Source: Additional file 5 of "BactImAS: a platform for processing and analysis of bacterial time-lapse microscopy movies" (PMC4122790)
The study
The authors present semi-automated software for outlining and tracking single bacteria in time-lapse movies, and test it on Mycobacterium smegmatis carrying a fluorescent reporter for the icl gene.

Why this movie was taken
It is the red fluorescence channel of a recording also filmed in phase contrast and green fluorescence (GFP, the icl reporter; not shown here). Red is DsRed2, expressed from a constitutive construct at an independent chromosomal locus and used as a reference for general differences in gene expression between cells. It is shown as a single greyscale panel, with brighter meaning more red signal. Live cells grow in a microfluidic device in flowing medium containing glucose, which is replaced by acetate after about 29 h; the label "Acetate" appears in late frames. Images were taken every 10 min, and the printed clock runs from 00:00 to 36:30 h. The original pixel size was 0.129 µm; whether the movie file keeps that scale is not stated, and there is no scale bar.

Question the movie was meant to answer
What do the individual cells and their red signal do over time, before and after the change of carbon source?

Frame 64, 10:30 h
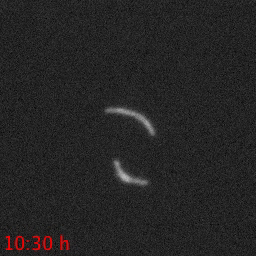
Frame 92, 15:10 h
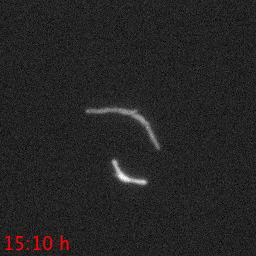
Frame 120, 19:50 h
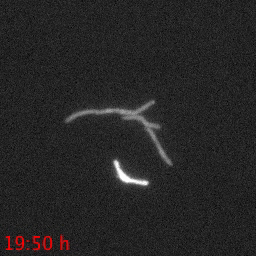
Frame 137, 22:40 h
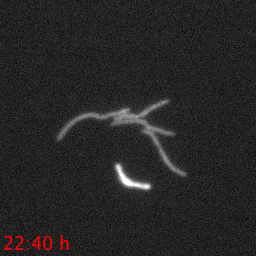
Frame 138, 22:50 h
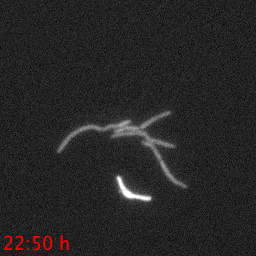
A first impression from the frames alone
The arrested founder goes through three DsRed2 phases on glucose: rise after growth slows, plateau, then decline before the acetate switch. Seen: the founder elongates with its neighbour until about 09:20 and has stopped by about 13:00. DsRed2 climbs from about 08:30 to display saturation, levels off near 20:00, and falls in the unsaturated thin arms from about 26:00. From the companion phase-contrast movie as noted, density loss begins before or near this decline. Established: stable protein accumulates when dilution stops. Inference: growth stops many hours before protein synthesis does, and the plateau and fall may mark synthesis shutting down, then leakage or death. Bleaching balanced by synthesis could also give the plateau and fall.

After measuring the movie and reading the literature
Stalled bacterium keeps gaining red protein, then stops
One bacterium that had nearly stopped growing gained as much red protein over about seven hours as its dividing neighbour's family did, then levelled off near 18 h and later slowly dimmed, for reasons this movie cannot settle.

What cannot be tested comes first. There is no bleach calibration, membrane dye, raw data or independent movie, so the cause of the plateau, the cause of the fall and the death of the cell are inferences from one founder.

What is seen: the lower founder's red signal falls at first, as does its neighbour's, then rises 2.7-fold from 8.2 h, close to the neighbour's onset at 7.5 h. That looks like shared recovery, perhaps from lag, rather than a response to arrest. Most elongation is over by about 10 h, loosely fixed, and all of it by 13-14 h. Measured the same way, the founder then gains as much red between 8.5 and 16 h as the whole dividing neighbour lineage, 30-31k each, although the rates differ by up to 40% in single windows.

The rise bends at 18.0 h, and at 17.7 h in flank pixels that never saturate. A control recovered known increases through clipping with at most about 9% loss. The plateau creeps up a further 6% to 21 h, and synthesis-step models place the main drop at 19-21 h, so 18-21 h is the honest range. Constant synthesis with bleaching fits poorly. This favours the reader's idea that production outlasts growth and then drops.

The decline begins near 22-23 h, earlier than the reader's 26 h, and reaches 22%. Its mean rate, about 0.02 per hour, is below the early loss in both cells, so bleaching could suffice. But phase density drifts down from 21-23 h and steeply after 25 h, with slight shortening. The order is unresolved, which leaves the reader's 'before or near' possible, and a stage shift at 22:50 adds doubt. Steady founder green argues against gross leakage, unless that green is autofluorescence.

A second cell supports the rise only. Its tip stops at about 29.7 h on acetate while two other arms extend; its red goes from 108 to 193, against 97 to 113 and 132 to 138 in those arms. It reaches clipping, so its plateau cannot be judged. Both arrested cells show little green, but the second gains some late, and a per-pixel measure of founder green falls; a contrast between the two promoters is only a lead.

The paper shows the bright cell in Figs 1B and 2 without comment and analyses only the upper lineage. Constitutive synthesis in non-dividing E. coli is the nearest known result. What remains new is a timed rise, stop and fall in one M. smegmatis cell.

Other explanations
1) Constant synthesis balanced by bleaching: fits badly. 0.08.
2) Display saturation makes the plateau: flanks and censored fit still level off, but a ~9% bias is possible and is as large as the 18-21 h creep. 0.07.
3) Leakage or lysis contributes to the red fall. For: phase density -33%, length -5%, and density starts to drift at 21-23 h, close to the red decline. Against: founder green holds at 6.6k, 6.4k, 6.7k, 6.9k from 20 to 32 h in a fixed geometry. Weakness: some green may be autofluorescence. 0.35.
4) Loss of dilution alone: explains why the founder is BRIGHTER, not its 2.7-fold rise in total. The rise starts close to the neighbour's own onset, so arrest need not have triggered it.
5) Maturation of an old DsRed2 pool: expected to decelerate; it could place the end of translation earlier than 18 h. 0.1.
6) Focus, lamp or rescaling: colony mean red is flat at ~55 from 8 to 24 h. The 15-px stage shift at 22:50 falls inside the decline-onset interval and is not excluded as a small contributor. My attempt to control phase density with colony cells failed (undefined in most hours), so focus is not ruled out for density.

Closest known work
Nearest: PMC6217170 (passages opened). Non-dividing E. coli under glucose pulses make constitutive GFP at 6.7e-5/min versus 9.2e-5/min in dividing cells. Same: near-normal constitutive reporter output without division. Differs: E. coli, pulsed starvation, those cells still lengthen, no later stop. Left as new: M. smegmatis in steady glucose flow, and the timed stop and fall, in 1 cell.
PMC8291646 (passages opened): a slow-folding DsRed accumulates in growth-arrested E. coli and Yersinia. Same: red accumulation on arrest. Differs: made by slow folding, no single-cell shutdown timing in what I read.
PMC13155453 (passages opened): M. smegmatis arrested by serine hydroxamate and regrowing. Differs: drug-induced; no reporter time course seen.
PMC11099131 (passages opened): M. smegmatis microfluidics with a red background marker; no such time course in the passages read.
PMC5042079, PMC9755487, PMC2843721: search abstracts only, not opened.
Unread lead from memory: long constant protein production in stationary-phase E. coli; not found, and the id tried was unavailable.

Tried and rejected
Rejected as the sole cause of the plateau: saturation, global rescaling, constant synthesis with bleaching.
Withdrawn from my first draft: that density loss clearly FOLLOWS the red decline (hourly values overlap), and that the founder's red rate strictly equals the neighbour's (windows vary 0.67-1.40). The first draft's 0.9-1.0 ratio used two different methods; one method gives 0.77-0.91.
Founder green after acetate rises without a local background (8.2k to 12k) but not with one (6.4k-6.9k): stray colony light is likely.
Noisy or broken measures: skeleton length; phase length at 35-36.5 h (29 px with red length unchanged).
No cell is known to have zero synthesis, so the bleach rate could not be measured.

